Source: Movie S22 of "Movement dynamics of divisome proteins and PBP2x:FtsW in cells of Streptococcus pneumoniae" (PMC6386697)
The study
The authors film fluorescently tagged cell division and peptidoglycan (cell wall) synthesis proteins in living, unencapsulated Streptococcus pneumoniae, an ovoid bacterium, and ask what determines how these proteins move.

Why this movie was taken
It is a drug-treatment experiment. Cells of strain IU13910 make HaloTag-bPBP2x, a transpeptidase of septal wall synthesis. A limiting amount of JF549 HaloTag ligand (120 pM) labels only a few molecules (red), so that single molecules can be followed. Bright field is shown in blue: cells are black with a blue outline. Cells lay on an agarose pad with 0.3 µg/mL methicillin, a β-lactam chosen at a dose that mainly inhibits bPBP2x transpeptidase activity, and were imaged after 45–75 min at 37 °C. Single-molecule TIRF microscopy, one panel, one frame per second, clock 0 to 180 s. Scale bar 1 µm.

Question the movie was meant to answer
How do labelled bPBP2x molecules behave at the septa of cells treated with methicillin?

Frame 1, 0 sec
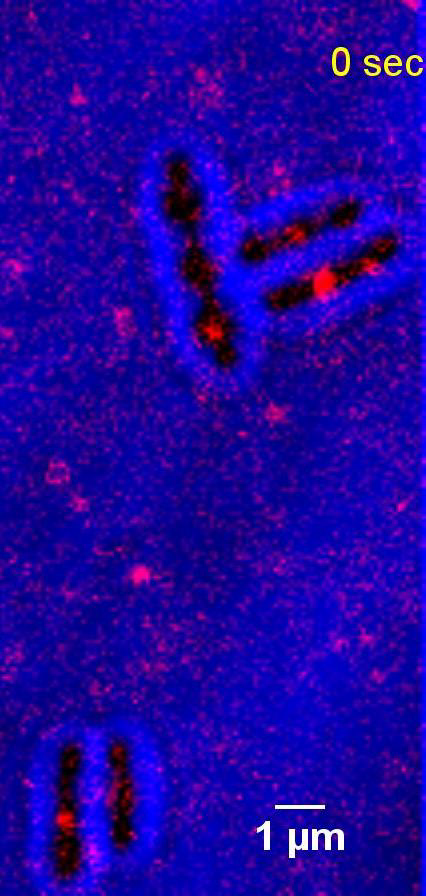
These pneumococci divide by building a cross-wall inward at midcell, where FtsZ organises the division machinery. FtsW polymerises lipid II into glycan strands and its partner, the transpeptidase bPBP2x, crosslinks them into septal peptidoglycan. Earlier work in untreated pneumococci found that bPBP2x and FtsW move together around the septal ring at roughly 20 nm/s, driven by wall synthesis rather than FtsZ treadmilling [PMC12214887]. Seen side-on, a molecule at that speed should sweep across the cell's width within tens of seconds, so three minutes is ample to detect it. Methicillin acylates the active-site serine of bPBP2x, so the test is whether blocking crosslinking stalls the enzyme.

The cells have already had 45–75 min of drug. Some look long and only weakly constricted, probably because septal closure is impaired while peripheral elongation continues, though one chain keeps clear constrictions. Sparse HaloTag labelling reveals a strong bPBP2x focus near the middle of one elongated cell (the member of the pair nearer the chain's lower end), another about 1 µm along the same cell, and weaker ones in its neighbour, in the chain and at midcell of a lower cell. bPBP2x therefore still appears to reach probable division sites despite the drug. The brightest focus could hold more than one molecule, and signals outside cells are probably stray ligand. One frame cannot show whether any molecule is moving.

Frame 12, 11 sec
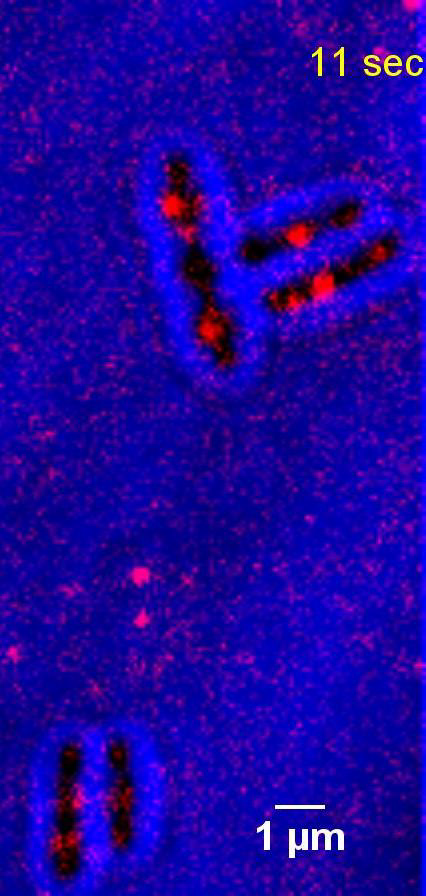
Two kinds of bPBP2x behaviour separate over these 11 seconds. Some molecules hold their place: the strong focus in the elongated cell, the one at its neighbour's middle and the one in the lower part of the chain show no clear net shift, though their brightness fluctuates. At the untreated speed, a molecule would travel about 0.2 µm around the ring in this time. The strong focus shows no such displacement across the cell, which fits an enzyme stalled with its synthesis complex, but motion near the edge of a side-on ring would be foreshortened, so this is still provisional. The elongated cell's second focus, about 1 µm from the first, also stays within about 0.1 µm along the cell for most of this time and is lost at its site by 11 s, so bPBP2x can also be held away from midcell.

Other signal is fleeting. In the upper part of the chain, bPBP2x appears by 1–2 s, shifts, fades and is bright again at 11 s, and mid-chain it shows only at 9–10 s, probably molecules diffusing in the membrane and blurring or leaving the TIRF field. In the left lower cell, the midcell focus is gone by 1 s, returns to midcell at 8 s and is joined at 9–10 s by signal about 0.7 µm toward one pole: brief visits to a probable division site, with at least two labelled molecules.

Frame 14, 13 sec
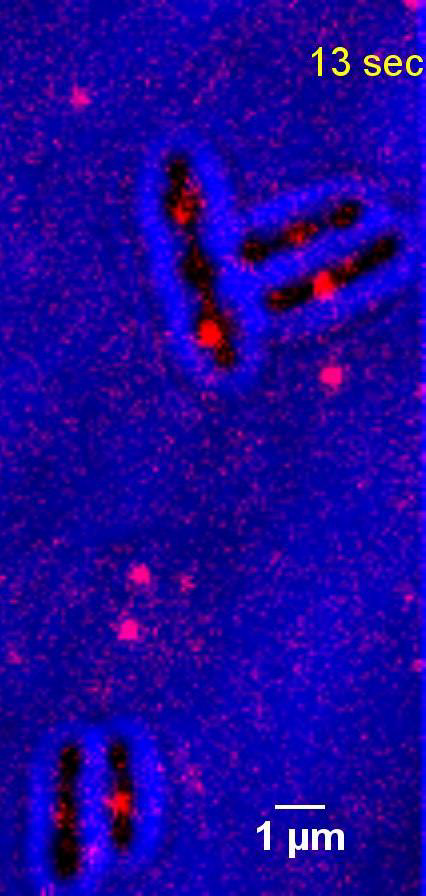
Most of the change in these two seconds is too abrupt for wall-synthesis-driven movement, which would carry bPBP2x only about 40 nm even at the untreated speed. In the right-hand cell of the lower pair, diffuse signal gathers into a compact focus near midcell by 13 s. A freely diffusing molecule has probably slowed or been captured there, but one second of brightness does not establish binding. In the upper part of the chain, bPBP2x dims and its centre shifts within a second, again more like membrane diffusion than steady travel.

The strong focus in the elongated cell stays put, and the one in the lower chain remains near the same site while becoming brighter and tighter. The neighbour's midcell focus fades by 12 s, leaving weak signal in place. Blinking, bleaching or departure could explain that, so methicillin need not have released it. The stalling interpretation is neither strengthened nor weakened over so short a time.

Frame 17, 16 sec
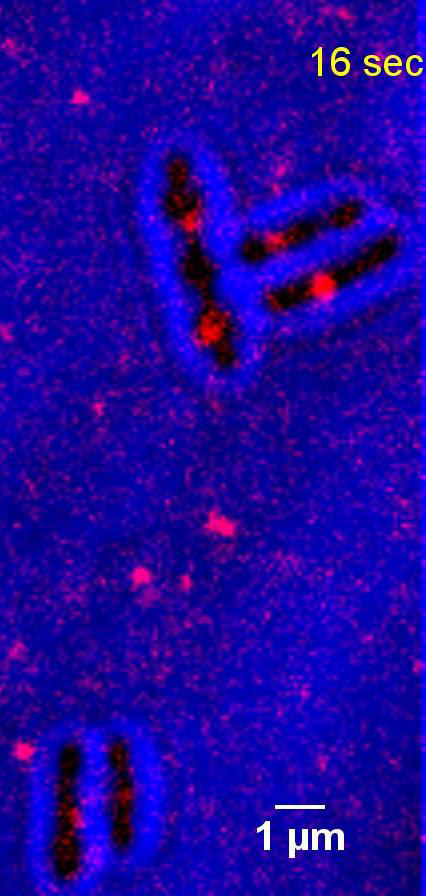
BPBP2x keeps showing two behaviours, with most labelled molecules now looking mobile. In the elongated cell's neighbour, bPBP2x had kept to its midcell site, within about 0.1 µm, for some 13 s. Now the signal is weak at 14 s, tightens into a focus at 15 s, then lies about 0.4 µm away along the long axis a second later. That is some twenty times the untreated septal speed and runs along the cell rather than around its ring, so it suggests release and diffusion in the membrane, unless one molecule faded as another appeared. Likewise, the focus in the right-hand lower cell is gone by 14 s, with diffuse signal left and a brief brightening near one pole at 15 s, so stable capture is not supported.

The strong focus in the elongated cell broadens at 15 s but returns to the same site, as expected for a stalled enzyme. The lower-chain focus also stays, though dimmer and more spread. In the upper chain, bPBP2x shifts toward a constriction and remains there at 15–16 s, too briefly to call binding.

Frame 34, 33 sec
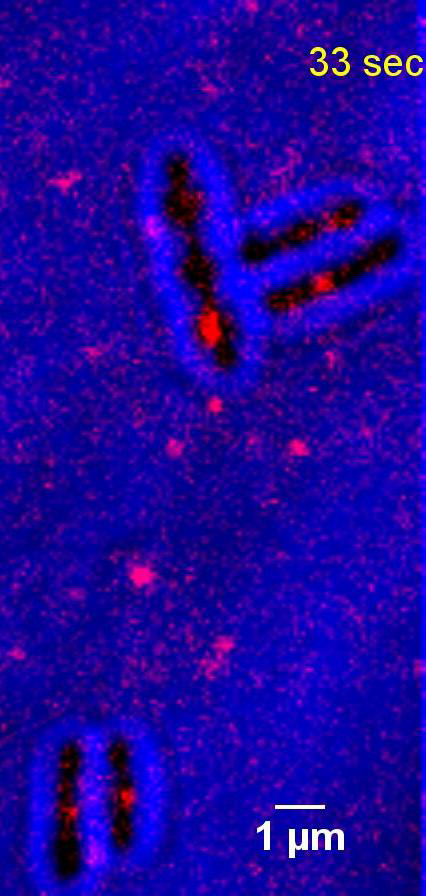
The most stable bPBP2x molecules remain in place long enough to strengthen the case for stalling. In the elongated cell, the strong focus shows no net displacement by 33 s, whereas untreated septal speed would have carried a molecule about 0.3 µm in this interval and 0.7 µm since the start, enough to show across the cell even allowing for foreshortening. It narrows and dims at about 22 s, after splitting momentarily into two points about 0.2 µm apart across the cell at 20 s, so at least two molecules probably shared this site and one bleached or left. The lower-chain focus also persists, though its changing outline suggests mobile molecules passing nearby.

Other bPBP2x remains mobile. A second focus lies about 0.7 µm along the elongated cell at 22–24 s, is nearer midcell at 26 s and gone by 27 s, while the strong one stays. In the chain, signal leaves the upper constriction, appears in the middle portion at 19 s, then vanishes by 20 s, so that pause was not stable binding. The neighbour and right lower cell show only weak or short-lived signal, but in the left lower cell a fainter focus is found at midcell in most frames from 15 s, often within 0.1 µm of one place. Methicillin-treated cells therefore still contain a diffusing pool alongside apparently stalled enzyme.

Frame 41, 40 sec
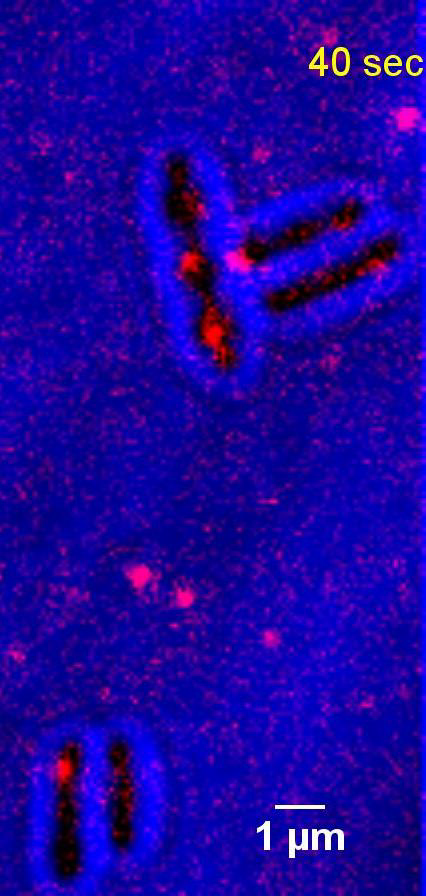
The long-lived bPBP2x focus in the elongated cell disappears between 33 and 34 s without first drifting across the cell. An abrupt loss suits photobleaching or blinking of a stalled molecule, though departure remains possible. Signal returns near that site at 38 s, shifts along the cell at 39 s and is nearly gone by 40 s, so it is probably recovery from blinking or another molecule visiting, not renewed stable binding.

The lower-chain focus is now the best evidence for stalling: it stays at its site through every fluctuation, while untreated septal speed would give about 0.14 µm of travel in these seven seconds. The left lower cell's midcell focus holds until 35 s, some 20 s in all, then is lost.

In the neighbour, bPBP2x stays within one region from 35 to 39 s but hops up to about 0.3 µm back and forth along the cell each second, so it looks confined rather than bound. At 40 s signal lies about 1 µm away at the chain-facing pole, suggesting diffusion, or a different molecule. Foci also newly appear in the middle of the chain and near one pole of the left lower cell, consistent with a continuing mobile pool.

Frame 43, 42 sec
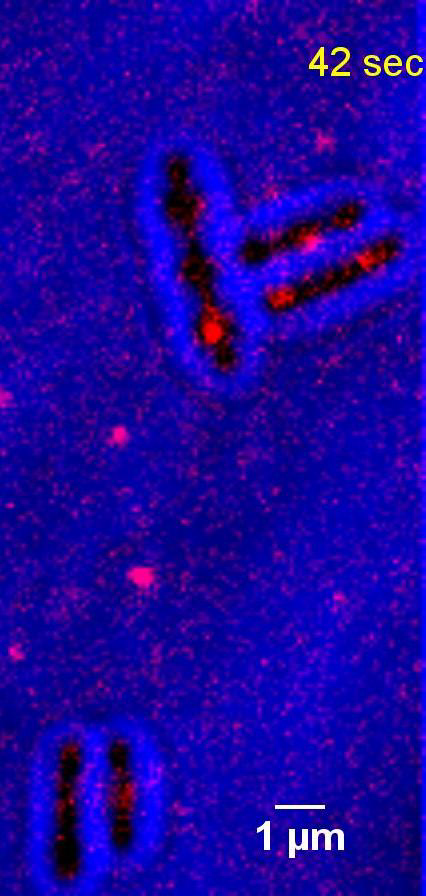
The mobile pool of bPBP2x dominates these two seconds. In the pair beside the chain, the cell near the chain's lower end shows two bPBP2x foci at 41 s, so it holds at least two labelled molecules. By 42 s the one near midcell is gone and signal lies about 1 µm away at the chain-facing pole, while the other remains, weaker. This could be fast membrane diffusion, or one molecule fading as another appears. In the other cell of the pair, weak signal shifts from near one end to the side of midcell, again far faster than septal movement.

The short-lived foci in the chain's middle and near the left lower cell's pole last through 41 s but are gone at 42 s, so neither shows stable binding.

The lower-chain bPBP2x holds its site and looks tighter as surrounding signal clears, still fitting a stalled enzyme. Two seconds of untreated travel would be only about 40 nm, so this adds little new evidence.

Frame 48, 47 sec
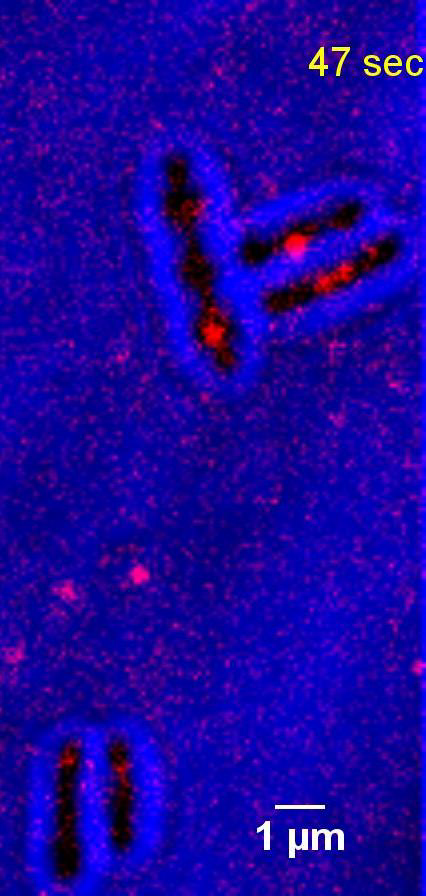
The stalled-looking and mobile bPBP2x populations both persist. The molecule in the lower chain keeps its site in every frame, although signal extends from it toward the middle of the chain at 46 s and then retracts, probably a second molecule passing. At the untreated speed it would have travelled about 0.9 µm since the start, roughly a cell width, so stalling is now its best-supported explanation.

In the pair, the cell nearer the chain's lower end shows bPBP2x on the far side of midcell at 43 s while its polar signal fades, little at 44–45 s, and at 47 s signal smeared over about half a micron around midcell, as expected of molecules diffusing during the exposure. In the other cell, separate signals at 45–46 s show at least two labelled molecules. One holds near midcell from 44 to 46 s, but at 47 s a brighter focus lies about 0.3 µm away, too fast for septal movement. In the right lower cell, bPBP2x is compact near midcell at 43–45 s and dispersed by 47 s, perhaps transient capture at a division site.

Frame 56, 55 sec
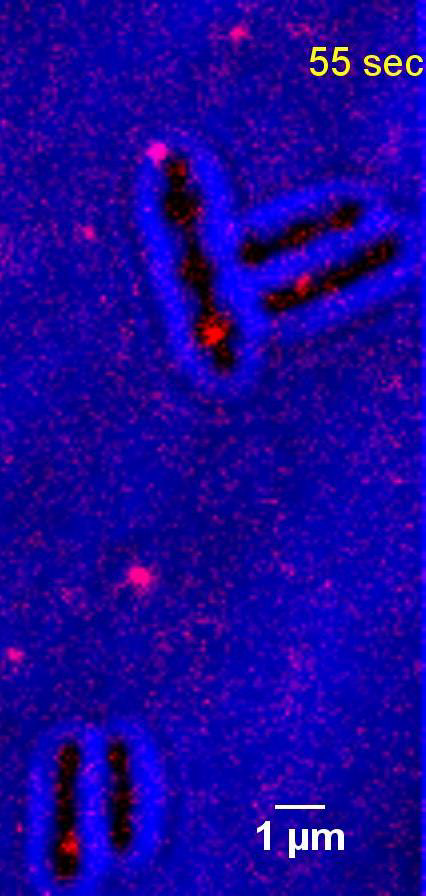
The contrast between stationary and mobile bPBP2x holds, with stronger evidence on both sides. The lower-chain focus keeps its site for all 8 s, despite a brief extension toward mid-chain at 48 s. Untreated septal speed would give about 0.16 µm of travel now, or 1.1 µm since the start, so a stalled complex remains the best explanation, although successive molecules using one site could look similar.

In the pair cell nearer the chain's lower end, two foci about half a micron apart show at least two labelled molecules at 50 s. None is distinct at 51 s, then a focus appears to shift about 0.6 µm along the cell's long axis from 52 to 55 s: the wrong direction and ten times too fast for septal movement. In the other pair cell, signal reaches the chain-facing pole within a second at 52 s, then disperses, again suggesting membrane diffusion. In the upper chain, bPBP2x lingers from 48 s, drifts about 0.3 µm toward mid-chain by 52 s and is gone by 54 s: slower, but probably only transiently confined.

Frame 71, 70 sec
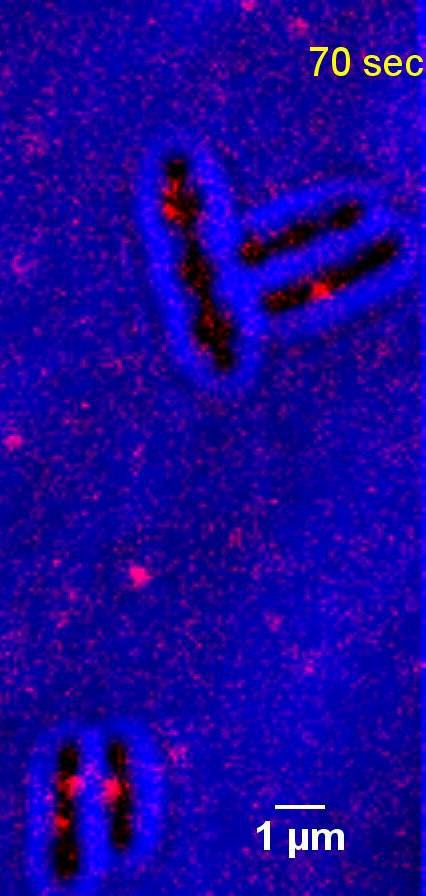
The lower-chain bPBP2x, until now the best candidate for a stalled enzyme, loses its stable site here. It is found within about 0.05 µm of one place through 61 s, when untreated septal speed would have carried it about 1.2 µm, although its signal spreads at 59–60 s. At 62 s the site is abruptly empty, with signal about 0.3 µm toward the pole; at 65–68 s only weak signal appears, about 0.35 µm to the other side, and by 70 s it is diffuse. The sudden loss suggests bleaching or release, leaving other molecules moving nearby.

In the pair cell nearer the chain's lower end, a bright bPBP2x focus lies near the chain-facing pole at 56–57 s, and a second later signal is nearly 2 µm away on the far side of midcell, probably a different molecule. bPBP2x recurs there to 65 s, then a bright focus sits near midcell at 68–70 s. That fits diffusion with pauses, or several molecules. In the upper chain, bPBP2x stays within about 0.2 µm from 58 to 62 s, vanishes, and returns to the same place at 70 s, perhaps by blinking or recapture. The lower pair shows only brief, shifting signals.

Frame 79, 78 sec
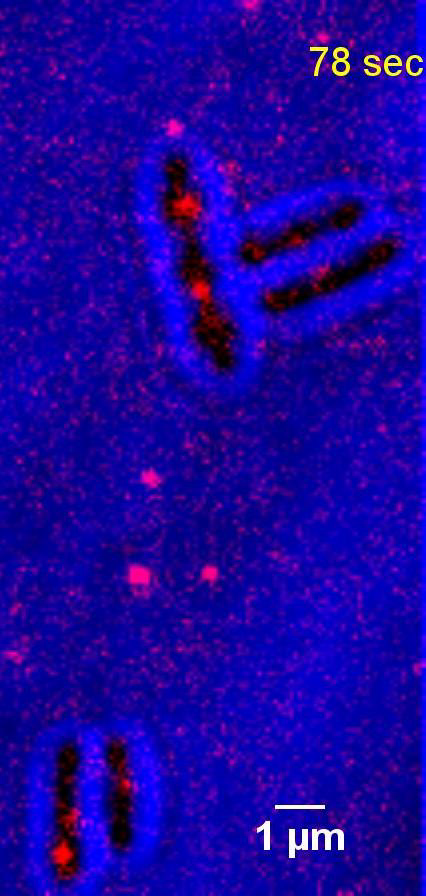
The mobile bPBP2x pool dominates these 8 s, with one exception at a division site. In the pair cell nearer the chain's lower end, the near-midcell focus shifts about 0.25 µm along the cell at 71 s, is gone at 72 s, is back near midcell at 74–75 s and is lost again by 77 s. Repeated brief capture at a division site, or blinking, could explain this.

In the upper chain, bPBP2x wanders within about half a micron and moves back and forth along the chain, unlike steady circumferential travel. A focus appears at the lower constriction at 78 s, too recently to call bound. The lower chain regains no stable focus at its former site, supporting bleaching or release.

In the left lower cell, a bright bPBP2x focus sits at midcell at 71–72 s and a fainter one remains close by to 78 s, the only labelled molecule that seems to settle at a division site. The same cell holds a second, bright bPBP2x from 73 to 78 s about 0.75 µm from midcell, toward one pole, within about 0.03 µm. Immobility alone therefore does not prove a stalled septal complex; this molecule may be bound or confined elsewhere, and untreated septal travel would be only 0.1 µm.

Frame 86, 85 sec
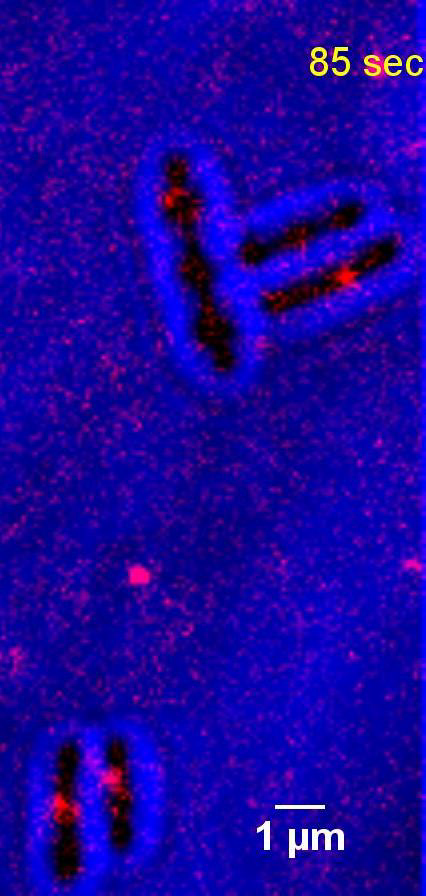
BPBP2x is still seen mostly as a mobile pool. In the pair cell nearer the chain's lower end, a focus shifts about 0.4 µm toward the chain between 79 and 80 s, blurs at 82 s, lies about 0.8 µm back the other way at 83–84 s, then returns about 0.4 µm by 85 s. These reversals run along the cell's long axis and far exceed 20 nm/s, so they fit membrane diffusion with pauses, not circumferential wall synthesis.

In the left lower cell, bPBP2x keeps its off-midcell site until 83 s, about 11 s in all with almost no scatter, and is gone at 84 s. At 85 s a brighter signal appears about 1 µm away near midcell, where the fainter focus has been since 73 s. If this is the same molecule, its confinement was reversible; bleaching and a second molecule are equally possible. Its neighbour shows signal at roughly one site at 79, 83 and 85 s, suggesting blinking or repeated capture.

In the chain, bPBP2x at the lower constriction fades within a second, so binding there is unsupported, and the upper focus disperses after 80 s. The left lower cell's faint midcell molecule is the only candidate for a stalled septal enzyme at present.

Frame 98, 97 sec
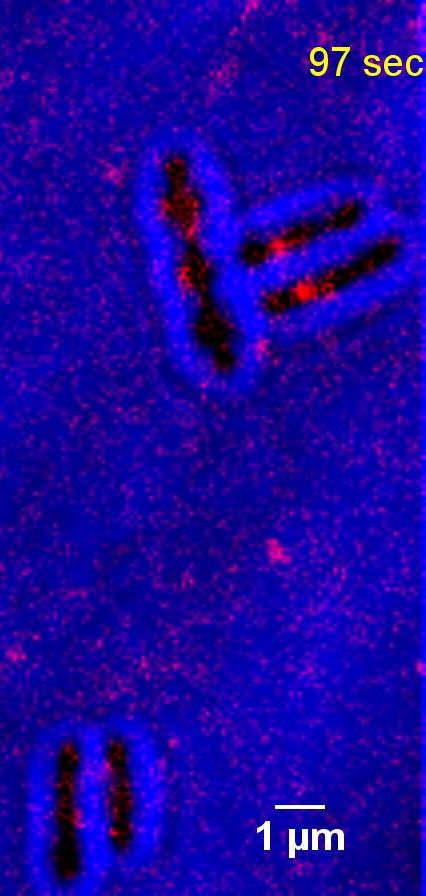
A faint bPBP2x focus now settles at midcell in the pair cell nearer the chain's lower end, so methicillin-treated division sites still retain it. From 88 to 97 s it is found in almost every frame close to one place, on one side of the cell, while other labelled molecules come and go: one is on the far side of midcell at 88–90 s, and at 97 s a bright focus lies about 0.4 µm toward the chain with the midcell one still in place. At the untreated speed, these 9 s would give about 0.2 µm of travel, and movement near the cell's edge is foreshortened, so stalling and slow movement cannot yet be separated. In the other pair cell, signal recurs at midcell from 87 to 91 s, appears weakly near the chain-facing pole at 93 s, is back near midcell at 95 s, then shifts again.

In the chain, a bright bPBP2x focus in the upper part at 87 s disperses by 89 s; another in the middle at 91–92 s fades by 93 s. The right lower cell loses its distinct foci, through bleaching or diffusion out of view. The left lower cell keeps only its faint midcell focus, seen at nearly the same place since 73 s. Over that time, untreated travel would be nearly 0.5 µm, which makes it a fair candidate for a stalled molecule.

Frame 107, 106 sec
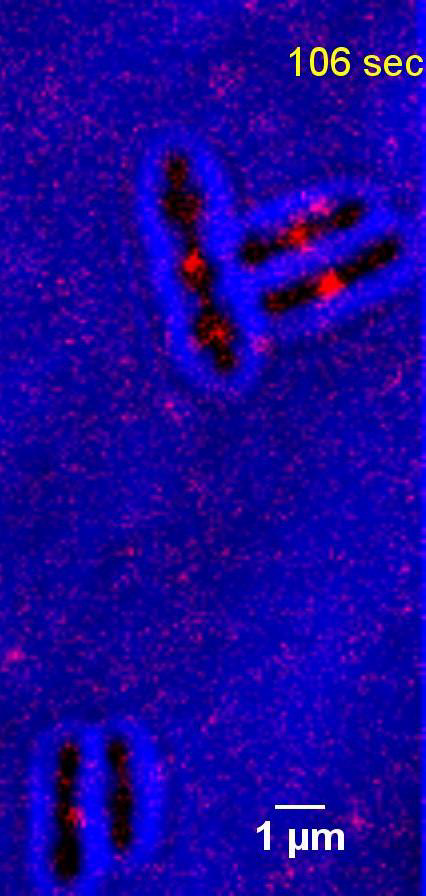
BPBP2x stays at probable division sites under methicillin, in two cells long enough to matter. In the pair cell nearer the chain's lower end, the midcell focus is present throughout and brightens by 104 s. Between about 97 and 106 s it also shifts by roughly 0.15 µm across the cell. Untreated septal movement over these 9 s would give about 0.18 µm, so this could be a brief spell of residual travel, but it is close to the scatter and a second molecule joining the site would look the same. Mobile bPBP2x passes nearby: toward the chain at 101 s, and about 1 µm toward the far pole at 103 s, gone by 104 s.

In the left lower cell, the midcell focus brightens from 101 s and stays within about 0.05 µm along the cell. Seen near this place since 73 s, when untreated travel would have been nearly 0.7 µm, it is now the clearer case for stalling, although successive molecules could share the site. The other pair cell shows only weak, recurring midcell signal.

In the chain, bPBP2x brightens at several places at 98–99 and 103 s, but these foci last about a second. At 106 s a focus reappears in the middle portion near its 103 s position, with diffuse signal in the lower part, still typical of a mobile pool.

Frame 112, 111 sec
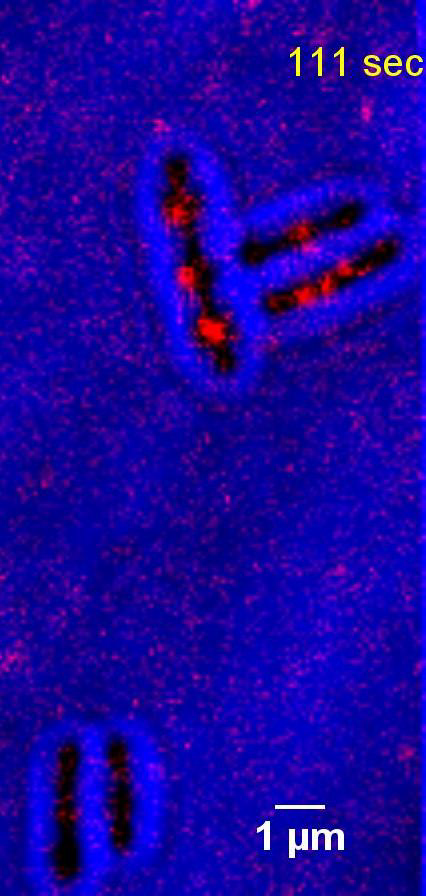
BPBP2x regains short-lived foci in the chain. In the lower part, diffuse signal condenses into a strong focus at 107 s that persists to 111 s, scattering by up to about 0.3 µm back and forth with no net travel. In the middle portion, bPBP2x shifts about 0.25 µm by 107 s, then keeps that site at one side of the cell to 111 s, dimming only at 108 s. In the upper part, a fainter focus appears at 110–111 s. These fit recapture at division sites, but untreated travel over 4 s would be only about 0.08 µm, and movement at the edge is foreshortened, so stalling is not shown.

In the pair cell nearer the chain's lower end, midcell bPBP2x keeps its site, and by 110–111 s there are also patches about half a micron to either side, showing at least three labelled molecules. In its partner, signal appears about 0.8 µm away near the chain-facing pole at 109 s and is back near midcell at 110 s. In the right lower cell, bPBP2x is compact at midcell only at 108 s, a fleeting visit. In the left lower cell, the midcell focus is bright to 108 s, off to the other side at 109 s and almost gone at 110 s. It had been found there for about 36 s, when untreated travel would be 0.7 µm, and its end could be release or bleaching.

